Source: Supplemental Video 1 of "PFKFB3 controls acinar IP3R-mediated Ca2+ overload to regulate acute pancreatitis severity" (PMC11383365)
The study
The authors use mouse models and acinar cell lines to test whether PFKFB3, an enzyme known as a regulator of glycolysis, plays a part in alcohol-related acute pancreatitis and in calcium handling by pancreatic acinar cells.

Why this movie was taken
It belongs to a set of six in vivo two-photon recordings of mouse pancreas. The calcium probe Fluo-4 (green, brighter when free calcium rises) was infused backwards through the main pancreatic duct 20 min before induction. The tissue was then stimulated by local injection, over 20 s, of palmitoleic acid (POA) or its ethyl ester (POAEE). The set compares DMSO control mice, mice given the PFKFB3 kinase inhibitor KAN0438757, and pancreas-specific Pfkfb3 knockouts. The caption gives only the video number; by order this is probably the DMSO control with POA, but that is unsure. Single panel, no labels, clock or scale bar. Acquisition is stated as 2 frames/s; the interval between the movie's 40 frames is not stated.

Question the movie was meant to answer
Does the Fluo-4 signal in the pancreas change during the recording, and if so when, where and by how much?

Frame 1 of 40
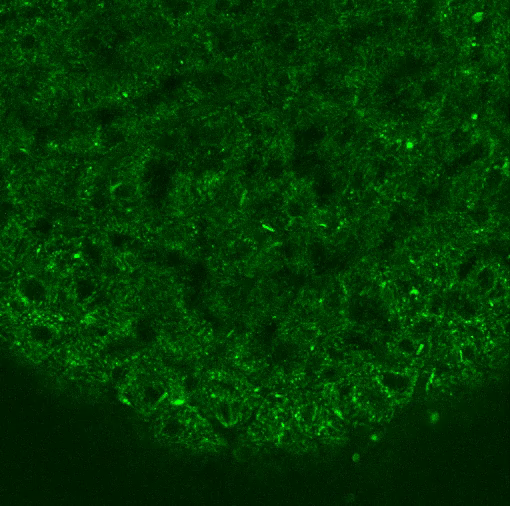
The pancreatic lobule is built mainly of acinar cells, grouped into acini that empty digestive enzymes into small ducts. In healthy acinar cells, secretagogues such as acetylcholine and CCK trigger IP3-driven calcium release from the ER, often as brief spikes starting at the apical, granule-filled pole. These spikes drive exocytosis and boost mitochondrial ATP production, which powers the SERCA and PMCA pumps that clear the calcium. Earlier work shows that POA and POAEE can disrupt this cycle: stores empty, calcium enters from outside and ATP falls, so calcium stays high and can lead to premature enzyme activation and necrosis. The experiment asks whether the tissue loses calcium control under this challenge and whether PFKFB3 matters.

Here the tissue appears to be at low, roughly resting calcium: Fluo-4 is dim and finely granular, with no acinus or connected group of cells standing out as uniformly bright. Rounded dark areas within the cytoplasm are probably nuclei, while larger gaps may be vessels or septa. The granular texture suggests some dye sits in organelles. Brighter cells near the lobule edge may reflect uneven loading or depth, and the scattered bright rods and spots cannot be identified or read as calcium signals from one frame. Nothing here shows whether injection has begun.

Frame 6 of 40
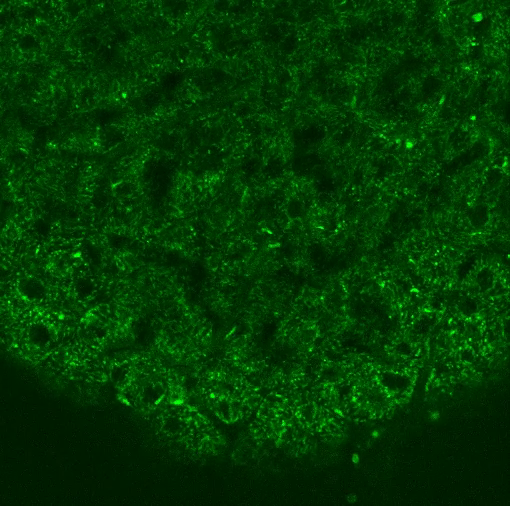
The acinar cells have not yet shown a clear loss of calcium control. The only trend is a slight, gradual gain in Fluo-4 signal, about 9% above background in acini near the lobule margin and about half that deeper in, so the interior still looks dim. No cell flashes and no wave passes between neighbours, although gap junctions couple the cells within an acinus.

The gain is in the granular cytoplasm, and the presumed nuclei remain dark and even stand out more sharply. In other cells, a large cytosolic calcium rise usually spreads into the nucleus through its pores, so these dark nuclei argue against a global rise. Dye held in organelles, possibly mitochondria or ER, could be reporting a small local increase, perhaps an early effect of the fatty stimulus.

A small focal shift is at least as plausible: some bright rods fade while others come into view, and several nuclear outlines change. The rods therefore remain poor evidence of calcium signalling, and the start of injection is still unknown.

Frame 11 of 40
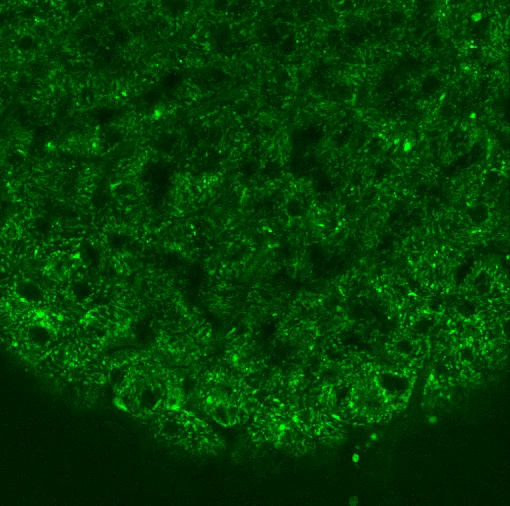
The marginal acini continue their slow rise in Fluo-4 signal, and a few places within them now stand out, but the tissue still shows no calcium wave or whole-cell overload. Over the last few frames, small patches of cytoplasm brighten beside two nuclei at one flank of the lobule and within an acinus at its tip, then persist rather than spiking and recovering. Neighbouring cells do not follow, and the nuclei stay dark.

The granules and short threads look sharper and seem to run radially in some cells, which fits mitochondria better than the apical zymogen granules. If the dye sits there, mitochondria may be taking up calcium leaking from nearby ER, though flavin autofluorescence could contribute. The persistent patches could be early, local calcium rises. However, the lobule also shifts slightly and new bright bodies appear elsewhere, so movement into the focal plane remains a strong alternative.

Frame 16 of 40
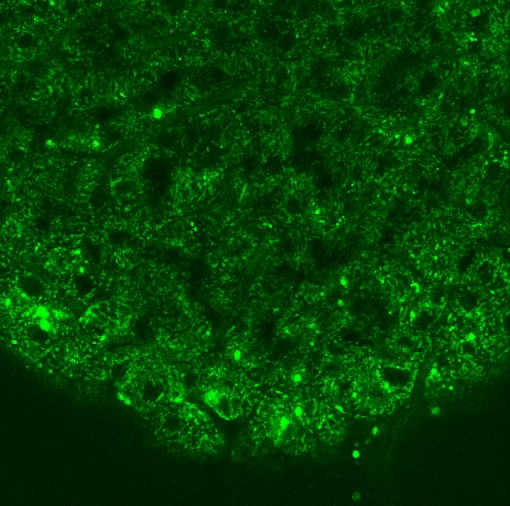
Small regions within several acini are now gaining Fluo-4 signal faster than the tissue around them, which makes a local calcium rise more likely. The patch between two nuclei at the lobule's flank swells into bright, adjoining bodies, and foci at the tip and beside a marginal nucleus strengthen step by step without recovering. Other compact foci strengthen in scattered acini, including some deeper ones, with no wave linking them.

The lobule lurches and settles during this interval, yet nearby mitochondria-like threads and most nuclei keep their places relative to one another and their brightness, so focal drift alone now explains these foci less well, though some nuclear outlines still change. Sustained release in the apical granule region, or calcium held in vacuoles, could produce such signals. Fluo-4 from the duct could also collect in acinar lumens, where extracellular calcium would light it up. Round bodies outside the lobule brighten too, so not every focus need be an acinar calcium signal. Dark nuclei and nearly unchanged neighbouring cytoplasm still argue against whole-cell overload.

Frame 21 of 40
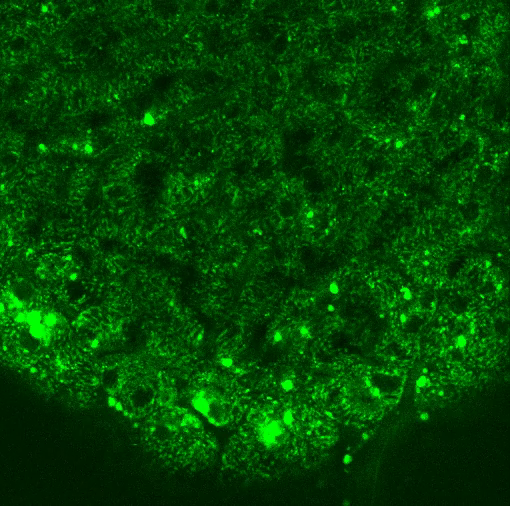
Calcium control now seems to be failing locally in several marginal acini, because their Fluo-4 foci keep growing and never recover as physiological spikes would. The focus in the tip acinus widens steadily into a diffuse-edged patch, while the flank foci enlarge and partly merge. Across the narrow cleft from the focus beside the marginal nucleus, a neighbouring acinus develops its own weaker patch. Deeper in the lobule, compact foci become more numerous, from about four to about twelve, but no wave connects these sites.

The tip patch lies near the middle of its acinus, with mitochondria-like threads around it, which fits the apical poles and lumen. Its ragged spread suggests cytosolic calcium more than dye in a narrow lumen, although saturation exaggerates its size. Sustained release plus store-operated entry, with ATP-starved pumps, could produce this; ATP is not measured here.

The tissue slides as a whole and brings more of the marginal acini into view, but that does not explain selective growth. Most nuclei and the deep cytoplasm remain dark, although the two nuclei beside the flank foci begin to lose contrast, so overload is not yet widespread.

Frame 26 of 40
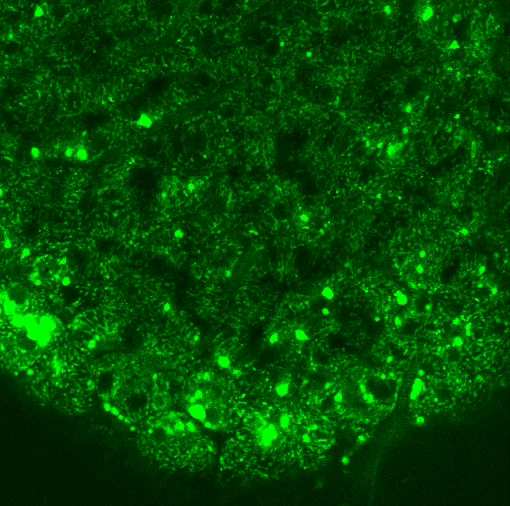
Calcium-linked signal is collecting in more sites across the lobule, increasingly in compact, rounded compartments rather than through whole acinar cells; the number of foci about doubles. At the flank, Fluo-4 foci fuse into one saturated mass between two nuclei that remain darker than the mass but no longer clear: their interiors brighten gradually. That could be calcium reaching the nucleus through its pores or glare from the mass. Across the cleft from the marginal nucleus, the weak patch resolves into a row of round bodies, and discrete spots strengthen in deeper acini, each at its own site and without a wave.

The tip patch, however, has stopped widening after a small step down, and the focus beside the marginal nucleus makes no net gain, so growth is no longer uniform; focal shift probably contributes there, since the tissue slides and that nucleus also changes outline.

These round bodies weaken my earlier preference for free cytosolic calcium. In acinar cells exposed to bile acid or excess CCK, large endocytic vacuoles form and trypsinogen is activated inside them [PMC4303308, PMC6023832]; dye taken up from the lumen could light such vacuoles. Dye-filled lumens or dye-accumulating lipid droplets remain possible. Mitochondria-like threads persist nearby, so most cells still look structurally intact.

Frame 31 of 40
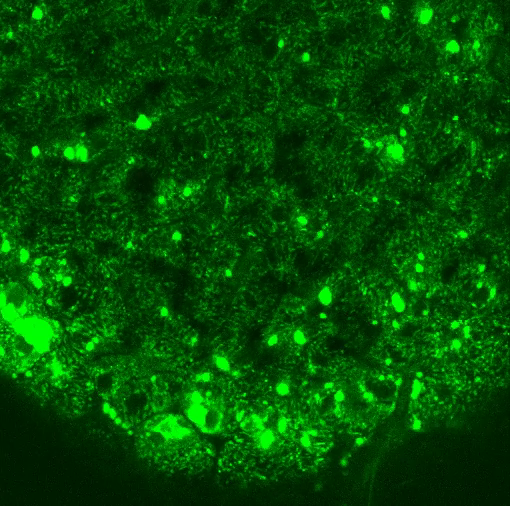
Calcium control is probably failing across larger parts of a few marginal acinar cells, while most of the lobule holds. In the acinus across the cleft, the row of round bodies merges step by step into one ragged, saturated patch that spreads between its darker nuclei, leaving the outer cytoplasm granular. This shape fits cytosol, or a swollen lumen, better than separate vacuoles, so I gave the vacuole idea too much weight. The focus beside the marginal nucleus enlarges again, and the flank mass fills in.

Both flank nuclei and that marginal nucleus continue to fill with a hazy Fluo-4 signal. Calcium entering through nuclear pores would do this, as expected if cytosolic clearance by SERCA and PMCA is overwhelmed, but cytoplasm at the same distance from the saturated mass is about as bright, so glare cannot yet be excluded.

The tip patch holds its size, neither growing nor recovering, while a second patch appears beside it in the same acinus. Deeper foci persist or enlarge in place and new ones join them, and no wave links the acini, favouring independent local failures.

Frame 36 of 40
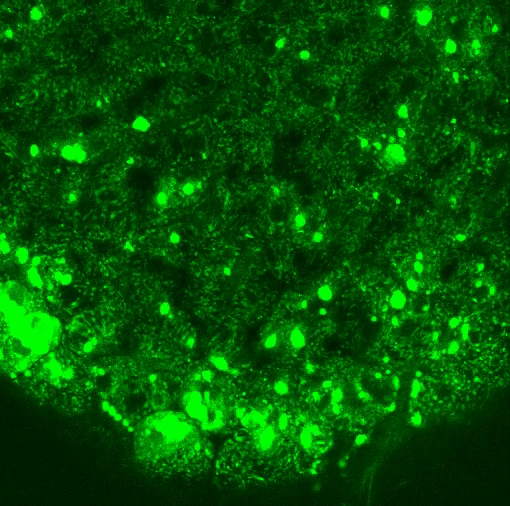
Calcium control now appears to fail cell by cell at the margin. In the acinus across the cleft, the Fluo-4 patch spreads from the centre and a diffuse haze fills the cytoplasm on one side up to the acinus's sharp outer border, blurring the nucleus there. On the other side the haze stops at a nearly straight edge, beyond which the cytoplasm stays granular and barely brightens, as if a cell boundary holds it. The flank mass likewise expands to a rounded edge and, below, to a straight dark line separating it from a cell with its own growing patch. A small dim spot opens inside the mass, where the signal had been saturated.

These borders favour cytosolic calcium over dye in a swollen lumen. The lower flank nucleus is now clearly brighter than cytoplasm equally close to the mass in the neighbouring cell, so glare alone no longer explains its haze. That neighbour keeps its radial mitochondria-like threads. Gap junctions may therefore have closed, as high calcium can make them do in other cells, or the neighbour may be clearing what arrives. Dye retention suggests the membranes have not ruptured.

The tip patch grows again and slightly passes its earlier size. Several deeper foci enlarge in place, and the interior cytoplasm between them gains signal only slowly.

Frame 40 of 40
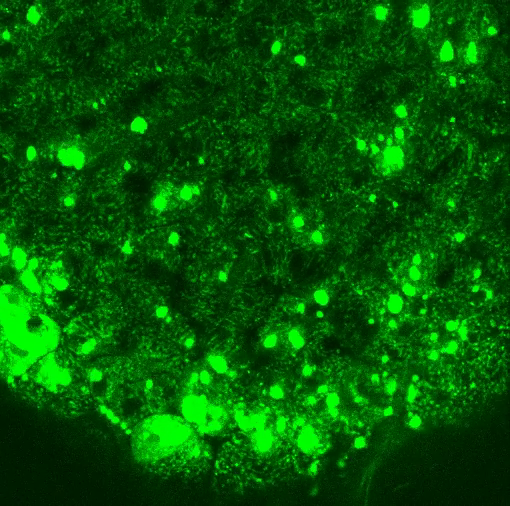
Calcium overload deepens in the marginal cells that were already failing, and most of the lobule still holds. In the acinus across the cleft, the saturated Fluo-4 patch widens step by step toward the outer border, while the granular part beyond the straight edge still resists. The focus beside the marginal nucleus swells, and a crescent-shaped focus near the tip fills into a rounded body. Continued entry and release outrunning SERCA and PMCA would explain this.

Within the flank mass, the small dim spot grows into a darker, sharp-edged, round void. It ends much darker than the flank nuclei, which have filled with signal, so it is probably not a nucleus of the same overloaded cell; a dye-excluding vacuole, a lipid droplet or a structure moving into focus would fit.

The adjoining cell keeps its radial threads. Several deeper foci enlarge in place, though motion stretches some, and the interior cytoplasm between foci is only slightly brighter than before. Overall, the signal rises progressively, strongest at the margin and without a wave or lasting recovery; saturation hides its full size, and this movie alone cannot test PFKFB3.

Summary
Healthy acinar cells release calcium from the ER in brief apical spikes, then clear it with ATP-driven SERCA and PMCA pumps. Earlier work shows that POA and POAEE can empty stores, promote calcium entry and lower ATP. Here the lobule began near apparent rest, with dim granular Fluo-4 and dark nuclei (frame 1). By frame 11, small persistent foci had appeared in marginal acini and at a few deeper sites. By frame 21 there were about 25, growing and partly merging, and about half of them lay deep in the lobule. By frame 31, signal was spreading between the nuclei of a marginal acinus. By frame 40 it filled one side of that acinus up to its outer border but stopped at a straight, probably cellular, edge on the other; it had also expanded at the flank, where nuclei gradually filled with signal from about frame 17, while some 75 compact foci dotted the field. The interior cytoplasm between foci brightened only slowly. No wave crossed the tissue, and apart from a pause at the tip (frames 22–31), the main foci kept growing and did not recover. Local failure of calcium clearance probably explains this, but ATP, calcium entry and enzyme activation were not measured. Frame numbers are the only reliable times.

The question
The movie answers partly. Fluo-4 signal clearly rises: faintly and locally by frame 11, plainly by frame 21, and most strongly at frames 31–40. On the displayed scale, whole-field signal above background about doubles, and the area of bright foci grows from almost nothing to about 8% of the field. The rise is largest in marginal acini, especially at the flank and near the tip, with compact foci scattered deeper; interior cytoplasm away from foci gains roughly 40%. Saturation hides the peak and nothing is calibrated, so calcium itself cannot be given. Focal drift contributes but does not explain the continued growth of matched foci. In the set's other recordings, videos 2, 4 and 5 develop similar growing foci and videos 3 and 6 almost none, so imaging does not always produce them; but those two show different tissue or a wider field, and none is labelled. The injection time, treatment and genotype are unconfirmed, so neither the fatty stimulus nor PFKFB3 can be assigned as the cause.

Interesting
1. Cells fail unevenly: a hazy, near-filled cell borders granular cytoplasm across a straight edge within one acinus (frames 33–40). Gap-junction closure or differing ATP reserve could isolate them. I am confident of the unevenness, not of its cause. Test with dye-transfer recovery and a combined ATP and calcium sensor; a stimulus-free recording at the same laser dose would check for laser damage.

2. Compact round foci start at different times (mostly frames 10–35) across many acini and enlarge in place. They could be calcium-rich endocytic vacuoles, dye-filled lumens or dye-collecting lipid droplets. The growth is clear, the identity unknown. Test with a genetically encoded cytosolic calcium sensor, a luminal dextran tracer, a lipid stain and a trypsin-activity probe.

3. A bright streak along the margin, on the flank side of the cleft acinus (frame 11), becomes two beads by frames 16–18 and a row of about five or six later. A thin stellate cell, nerve fibre or capillary wall may be beading under stress, though the tissue slide at frames 20–21 may have brought some beads into focus. Confidence is low. Test with cell-type reporters, a vascular dye and repeated z-stacks.

